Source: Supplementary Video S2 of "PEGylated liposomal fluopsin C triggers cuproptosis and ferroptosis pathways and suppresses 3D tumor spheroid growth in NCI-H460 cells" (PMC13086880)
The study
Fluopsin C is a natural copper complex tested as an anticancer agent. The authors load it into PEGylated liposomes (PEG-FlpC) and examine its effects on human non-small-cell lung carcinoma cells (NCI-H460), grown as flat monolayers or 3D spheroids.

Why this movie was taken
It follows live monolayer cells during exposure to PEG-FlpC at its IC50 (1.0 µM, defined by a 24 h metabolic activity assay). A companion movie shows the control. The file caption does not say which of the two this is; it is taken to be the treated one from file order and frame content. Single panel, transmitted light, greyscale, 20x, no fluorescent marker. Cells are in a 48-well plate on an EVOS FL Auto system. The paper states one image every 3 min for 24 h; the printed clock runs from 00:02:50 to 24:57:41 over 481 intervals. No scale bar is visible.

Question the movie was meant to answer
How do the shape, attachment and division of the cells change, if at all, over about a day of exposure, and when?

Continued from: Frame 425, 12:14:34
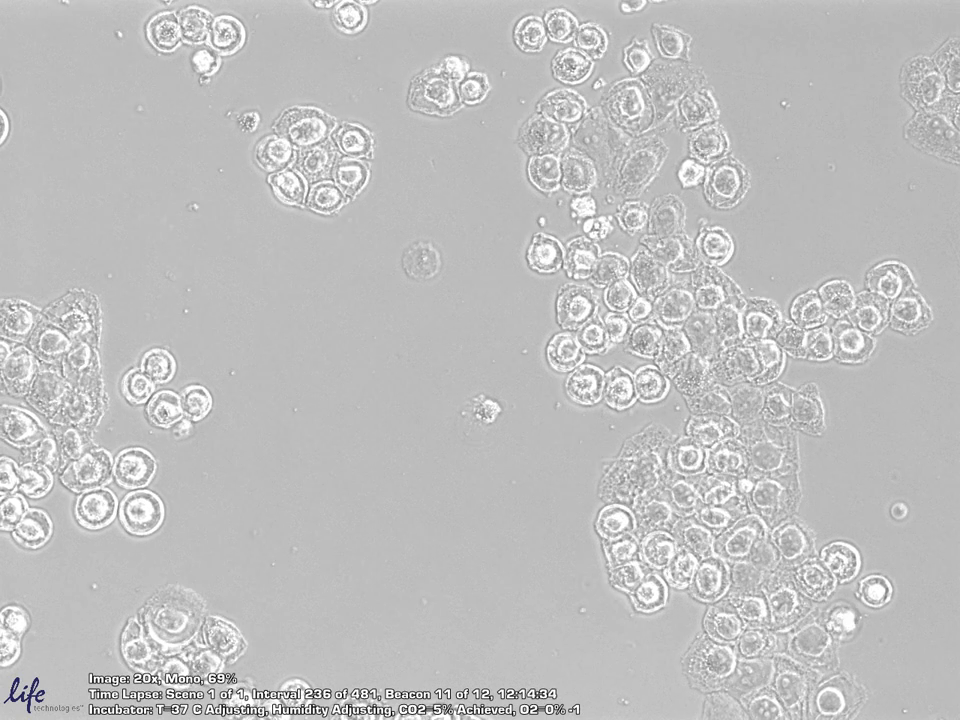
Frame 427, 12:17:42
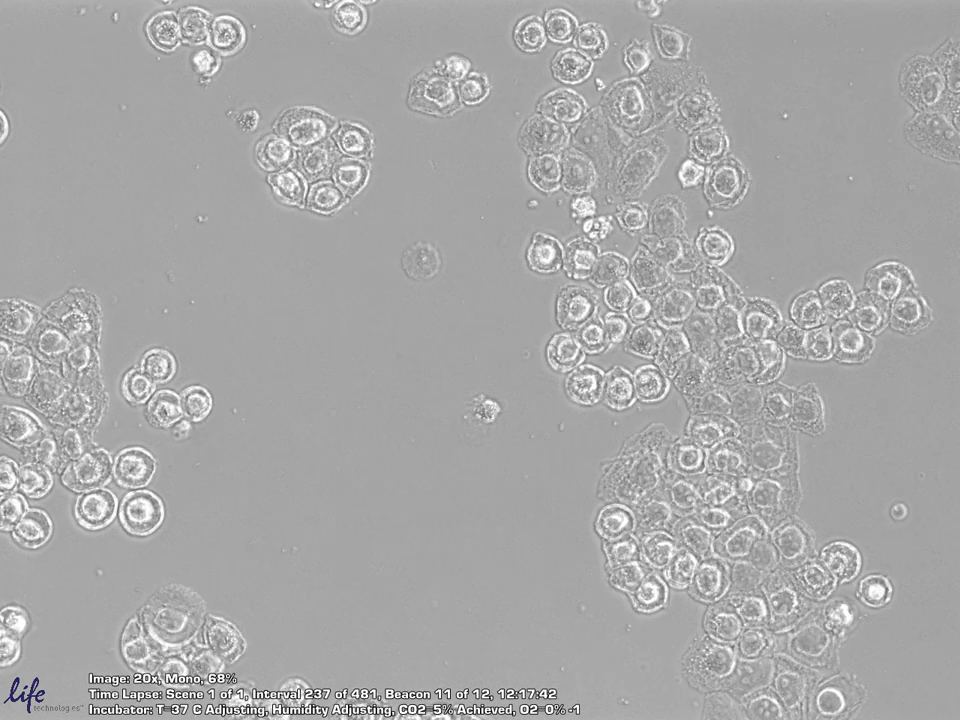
Over these three minutes the population holds its contracted state, and visible change is mostly limited to cells already dying. Domed cells keep their outlines, neighbours and footprints, and the flatter cells within the main sheet stay spread and joined. Contraction in the survivors is therefore slow or has settled into a balance with the remaining adhesions. The whole field darkens evenly, including bare substrate, so this is not a loss of cell refractility.

The dying cell at the lower right margin still remodels its surface: its pale bulge becomes less distinct, and small beaded lobes appear along the side facing its flat neighbour. Bleb withdrawal or break-up into smaller blebs would explain this, and withdrawal would imply some working cortex, but collapse of a leaking bleb could look similar. In the small cluster, the newly lobed cell looks slightly rounder while still touching its partners, too small a change to show recovery. I see no new cleavage.

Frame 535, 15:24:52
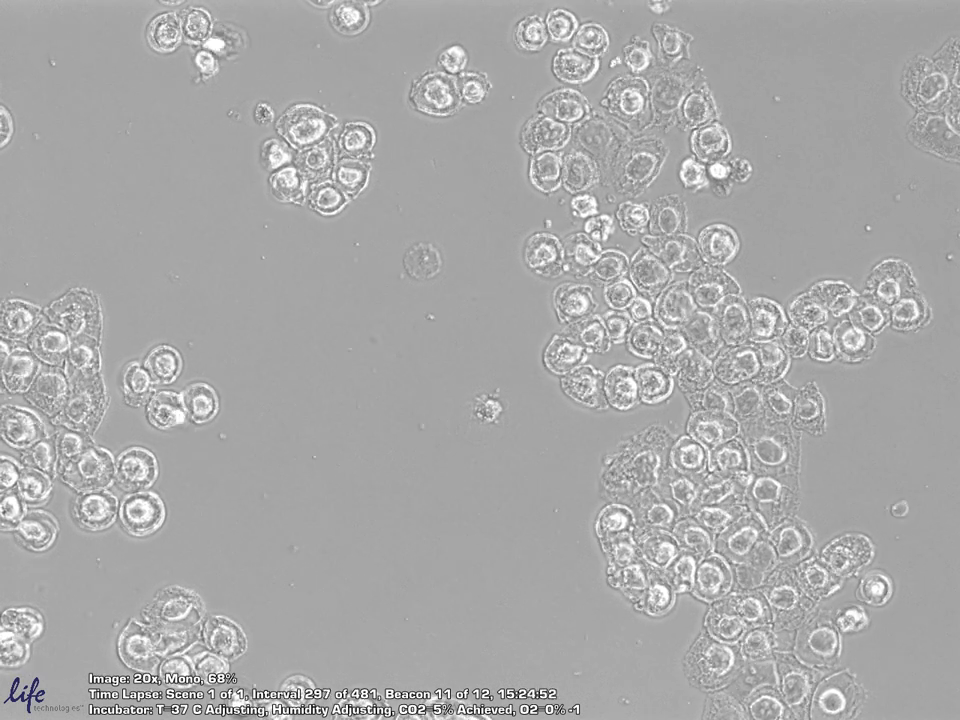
The cells keep dying one at a time, and more of the casualties are now contracted, domed cells. On the outer side of the upper island, a large dome beside an already bright, dying cell collapses between about 12:48 and 13:20, ending as a compact body with granular blebs. The right-hand member of the upper-left trio holds its dome until about 14:22, then by 14:53 breaks down into a lobed mass, leaving a bright core beside a pale, granular veil. Condensation with blebbing fits apoptosis; the veil could be swollen, leaking membrane, which this unlabelled movie cannot test. A ring-island cell also brightens and shrinks by about 13:51, probably following them.

The lobed cell in the small cluster rounds into a small, bright body, which favours condensation over recovery. Most domes survive with their contacts, and flat cells in the main sheet stay spread, so sensitivity or timing differs between cells. I see no clear cleavage, consistent with continued suppression of division.

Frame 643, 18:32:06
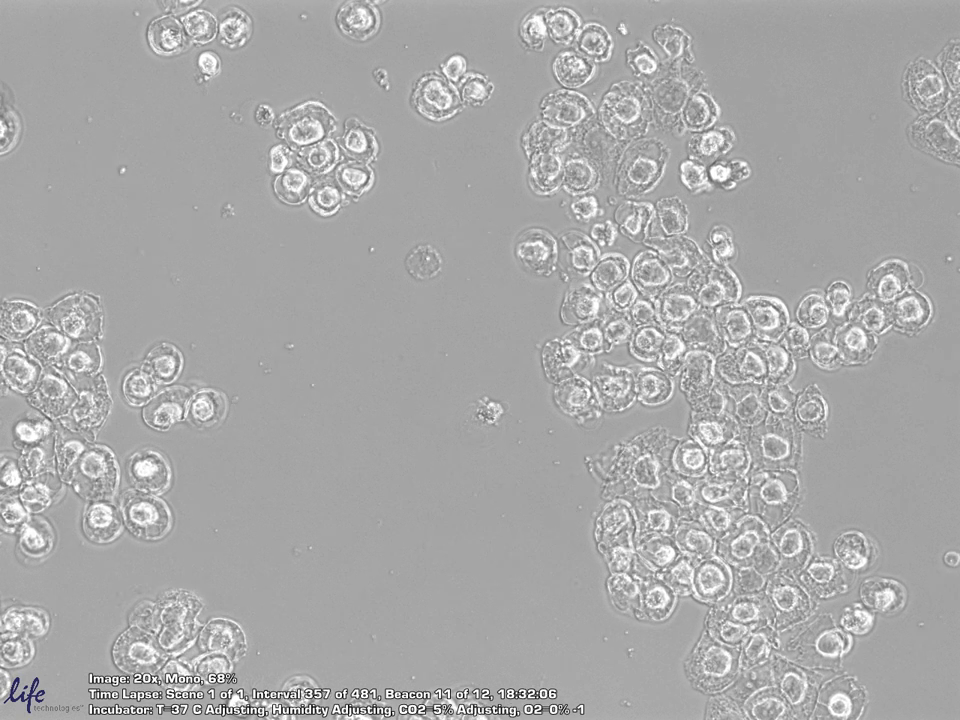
The surviving cells keep loosening their attachment, and a few more die. The outer-margin cell of the main sheet, which blebbed near 5:15 and then smoothed into a dome, holds until about 16:11. Between about 16:18 and 16:39 its core condenses and its surface breaks into blebs, and by 17:07 it is a small, irregular bright body, probably apoptotic. Its early blebbing was reversible, but it only delayed death by about eleven hours.

At the lower right margin, an oblong cell draws away from its neighbour and rounds by about 16:27. It later shows a pale crescent beside its granular core, as do several other domes, perhaps from broad blebs or swelling. The right-hand member of the upper-left trio stays a bright core inside a pale halo, so it shows no recovery. Ragged spikes now stand off the outer edge of the large flat cell, where the drifting sheet caught; they are probably that remnant's free edge, although retraction fibres are not excluded.

In the side arm, one broad profile resolves into two rounded cells. With no clear mitotic rounding beforehand, separating neighbours seems likelier than division. Flat cells in the main sheet remain spread.

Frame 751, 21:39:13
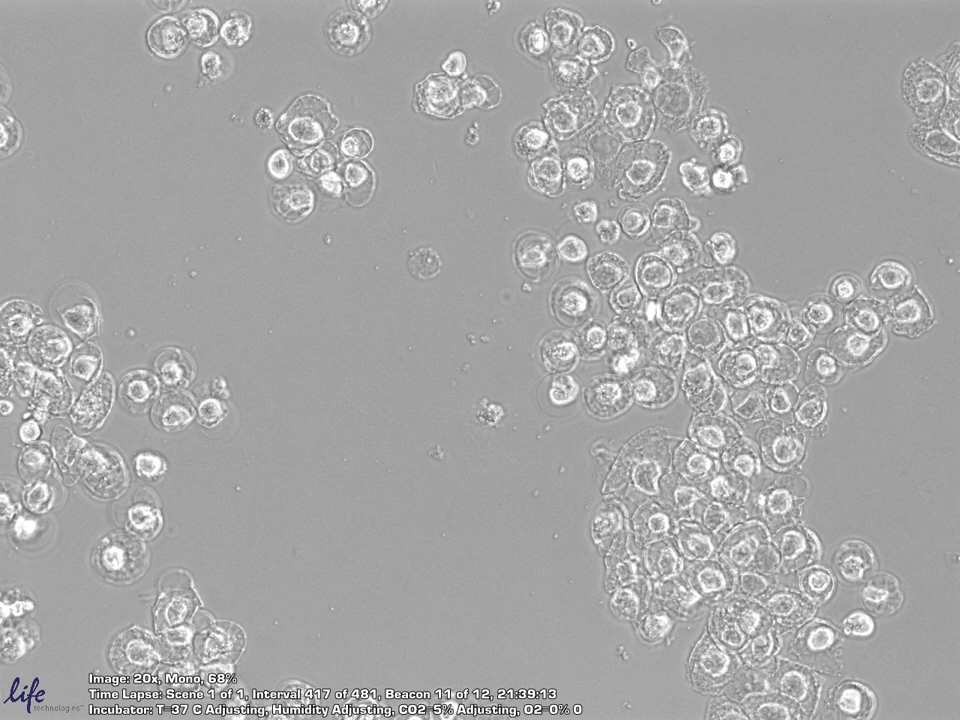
The remaining cells increasingly fail to hold their shape, and death now reaches the crowded interior of the main island. Two contracted cells there brighten one after the other, the first from about 19:39; the second swells, lifts and condenses within about 20 minutes to 20:03. Both are compact, irregular bodies by 20:36, with apoptosis likely. In the left-hand group, a round cell blebs and condenses by about 19:04, and the nearby cluster's outer cell shrinks within a wide pale bubble by 21:39.

More cells bulge a smooth, pale rim around a gathered granular core, often crossed by thin strands. The large flat cell stays spread, but its cytoplasm opens into clear compartments separated by strands. Fluid-filled blebs, vacuoles or failing ion pumps could explain these pale spaces; rupture is not shown.

Gaps open along the main island's left margin as domes round up separately. The strand beside the large flat cell curls without any matching change in the cell's own border, as the stuck remnant's free edge would, so it says little about the cell's grip. I see no clear cleavage.

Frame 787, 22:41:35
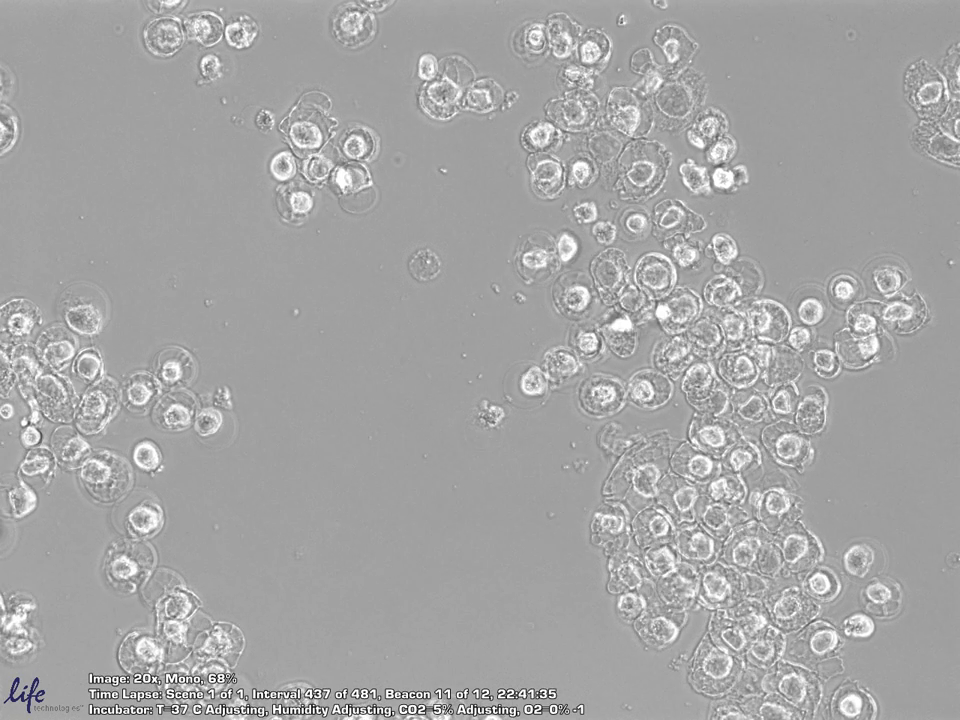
The surviving cells lose cohesion faster along the main island's left margin. Between about 22:01 and 22:22 a bright, round core inside a wide pale bubble moves outward with its inner neighbour, and by 22:41 they form a short chain over bare substrate. The likeliest reading is that they are peeling free as junctions and anchors fail, though residual tension or crowding could also push them. The second of the two dying interior cells shifts upward by 22:32 onto a granular neighbour, probably carried passively.

More cells bulge a pale rim, now in the side arm and along the main island's upper edge, where one granular core draws inward by 22:10 beneath a broad clear bulge. In the cluster at the lower left, the upper cell's strand-crossed bulge shifts round its flank and enlarges by 22:32. In the small cluster, one cell's bulge shrinks while a larger neighbour inflates a new one from about 22:11, so swelling can reverse in one cell as it grows in another and need not mean rupture.

The loose material beside the large flat cell shifts and spreads like a trapped remnant, while the cell stays spread. I see no clear cleavage.

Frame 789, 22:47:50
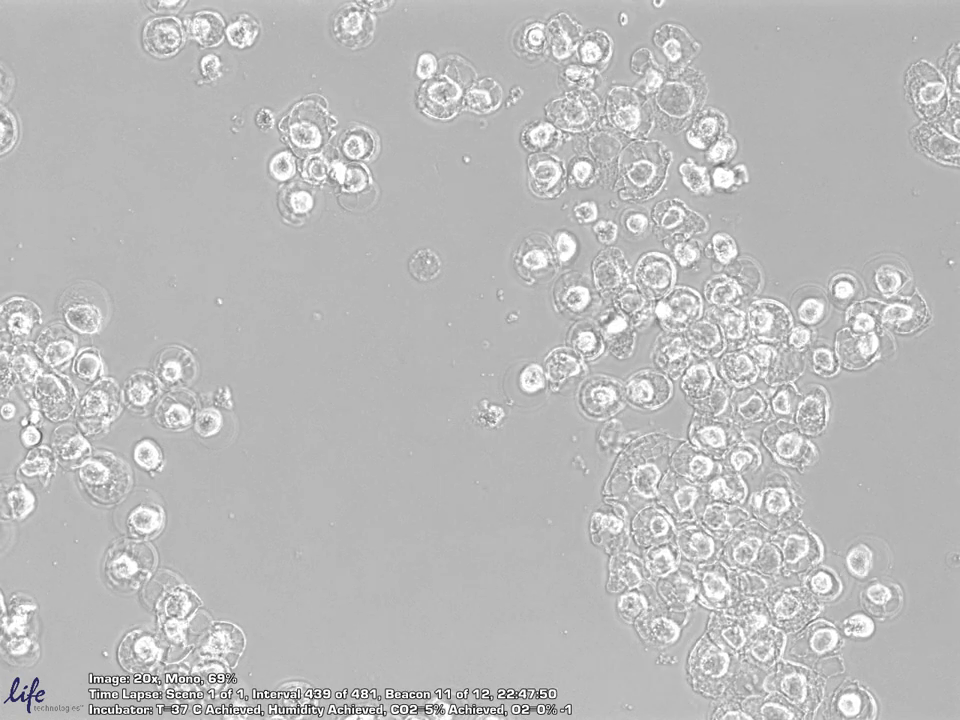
The contracted cells mostly hold their state over these six minutes, while some keep reshaping their surfaces. In the small cluster and the cluster at the lower left, the pale, strand-crossed bulges persist without a clear change in size, so whatever fluid fills them is neither lost nor quickly recovered. The field becomes brighter as a whole, so the lower contrast of the cells here is not a loss of density.

At the main island's left margin, the two-cell chain gains little ground, so peeling is intermittent rather than a steady crawl. Its inner cell shifts from an oval to a lopsided, angular outline while staying close to both neighbours, probably because tension or blebbing is redistributing around its remaining contacts.

The large flat cell keeps its broad, arched border and its clear, strand-divided cytoplasm, with the stuck remnant still beside it. The two condensed interior bodies persist, and I see no clear cleavage or new collapse.

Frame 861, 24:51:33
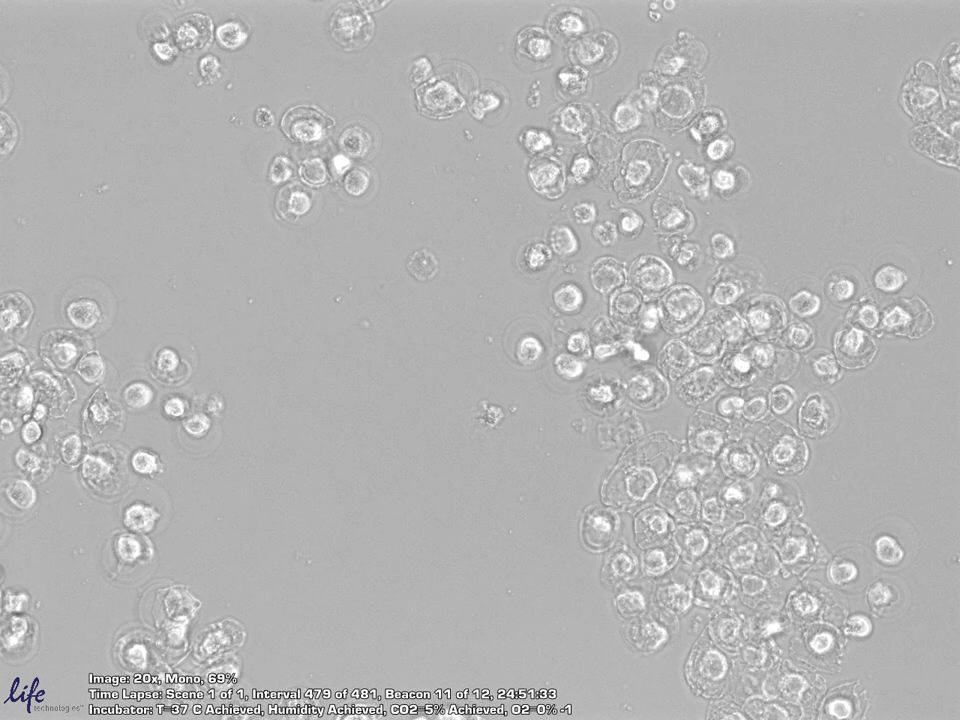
The population is breaking from sheets into single rounded cells, as surviving contacts fail faster than new ones form. The chain at the main island's left margin splits: its outer cell stands alone by about 23:49, while the inner one stays near the island. The left-hand group opens into separate cells, and at the lower right margin a round cell moves steadily outward. Cortical tension pulling against weakened cadherin and integrin attachments would explain this, but neither was measured.

More of the separated cells become compact cores inside wide, very faint bubbles, most clearly in the left-hand group. Thin, diluted cytoplasm under a detached membrane would look like this and could mean failing ion control, but leakage is not shown. Death continues sporadically: the small cluster's right-hand cell becomes an irregular, lobed body, and at least one more cell inside the main island brightens and condenses by 24:51, probably apoptosis. The first interior corpse changes position and blurs, so it probably sits loosely on its neighbours.

The large flat cell stays spread, and the remnant caught beside it opens into a foamy patch. I still see no clear cleavage: the day ends with lost spreading and apparently suppressed division. How many cells remain viable cannot be read from shape, and an IC50 based on metabolic activity need not mean half are dead.

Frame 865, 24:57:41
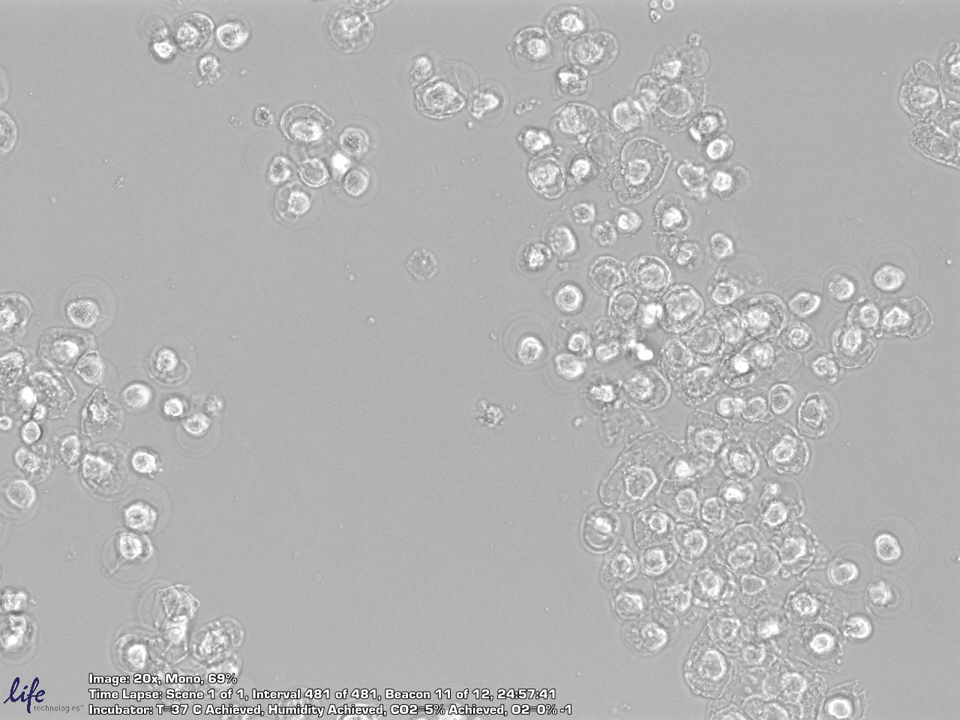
The surviving cells end the recording still rounded and only loosely joined, and six minutes is too short for their slow detachment to advance visibly. Most keep their outlines, gathered granular cores, pale bubbles and remaining neighbours, and I see no new cleavage.

The fastest change is in dead material. The foamy patch beside the large flat cell shows a thinner, more angular outline by 24:54 and keeps it at 24:57. It is probably the remnant that drifted across and caught there many hours earlier, now turning or unfolding where it is held. The large flat cell's own border does not move with it, so this is neither renewed spreading nor tearing of the living cell.

The brightest dying body inside the main island shifts slightly and its neighbour looks less elongated, as loosely held remains would. Whether the remaining cells could recover and divide after drug removal cannot be known from this movie.

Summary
NCI-H460 cells stay flat by balancing cortical tension against integrin and cell-cell adhesions, and they loosen this grip briefly to divide. At 00:02:50 most form flat, cohesive islands. Over the first four hours cells round, cleave and in part respread; the last clear cleavage is at about 3:33 to 3:40. One cell is blebbing by about 1:50. Doming, in which cells gather into thick bodies around the nucleus, starts in a few cells by 05:06:37 and reaches most islands by about 6:20 to 8:30. By 11:40:10 thin skirts have drawn in and a minority have collapsed, probably by apoptosis. Deaths then continue one cell at a time. From about 18:32 pale, smooth bulges surround condensed, granular cores, and by 21:39:13 they are common, with clear compartments in some flat cytoplasm. Contacts fail and islands open into separate round cells by 24:57:41. Copper or protein-folding stress could drive this, but no pathway was visible, and without a dye, shape alone cannot say which survivors are intact.

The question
The movie largely answers the question for this well. Shape changes clearly: flat cells at 00:02:50 begin doming near 5:00, are mostly domed by 11:40:10, and bulge by 21:39:13. Attachment weakens gradually, with skirts drawing in before neighbours separate; the loss of cohesion is plainest between 21:39:13 and 24:57:41, although most cells remain on the substrate. Division works early, and I saw no clear cleavage after about 3:40, but crowding could hide some. In the companion well, cells keep cleaving past 20 h and stay in flat islands, which supports taking this as the treated well. One field each cannot separate drug from carrier or position effects; empty liposomes and replicates are needed. The movie also cannot give a fraction killed.

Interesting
1. Pale bulges around shrunken cores (21:39:13, 24:57:41) could mean swelling and membrane failure rather than pure apoptosis; oncosis has been reported for Fluopsin C in breast cancer cells [PMC13653836]. The clear compartments could also be vacuoles, as in paraptosis, which metal complexes can induce [PMC7873879]. The shapes are convincing, the mechanism uncertain. Time-lapse with annexin V, propidium iodide, an ER marker and a caspase reporter, with and without a caspase inhibitor, would separate them.

2. Two pairs of sister cells lost the boundary between them hours after cleavage (about 7:04 to 7:18 and 8:07 to 8:21), so abscission may have failed and left binucleate cells. Confidence is low, because tight overlap could hide a boundary. Daughters that merely stay round are not informative, since some in the companion well do so for more than two hours. A membrane and DNA reporter in both wells would test it.

3. The outer-margin cell blebbed near 5:15, smoothed by about 7:00, then collapsed at about 16:18 to 16:39. Early blebbing may therefore be reversible without saving the cell. The events are clear, but it is one cell. Drug washout at set times, with single-cell tracking and a cortical actin reporter, could locate the point of no return.

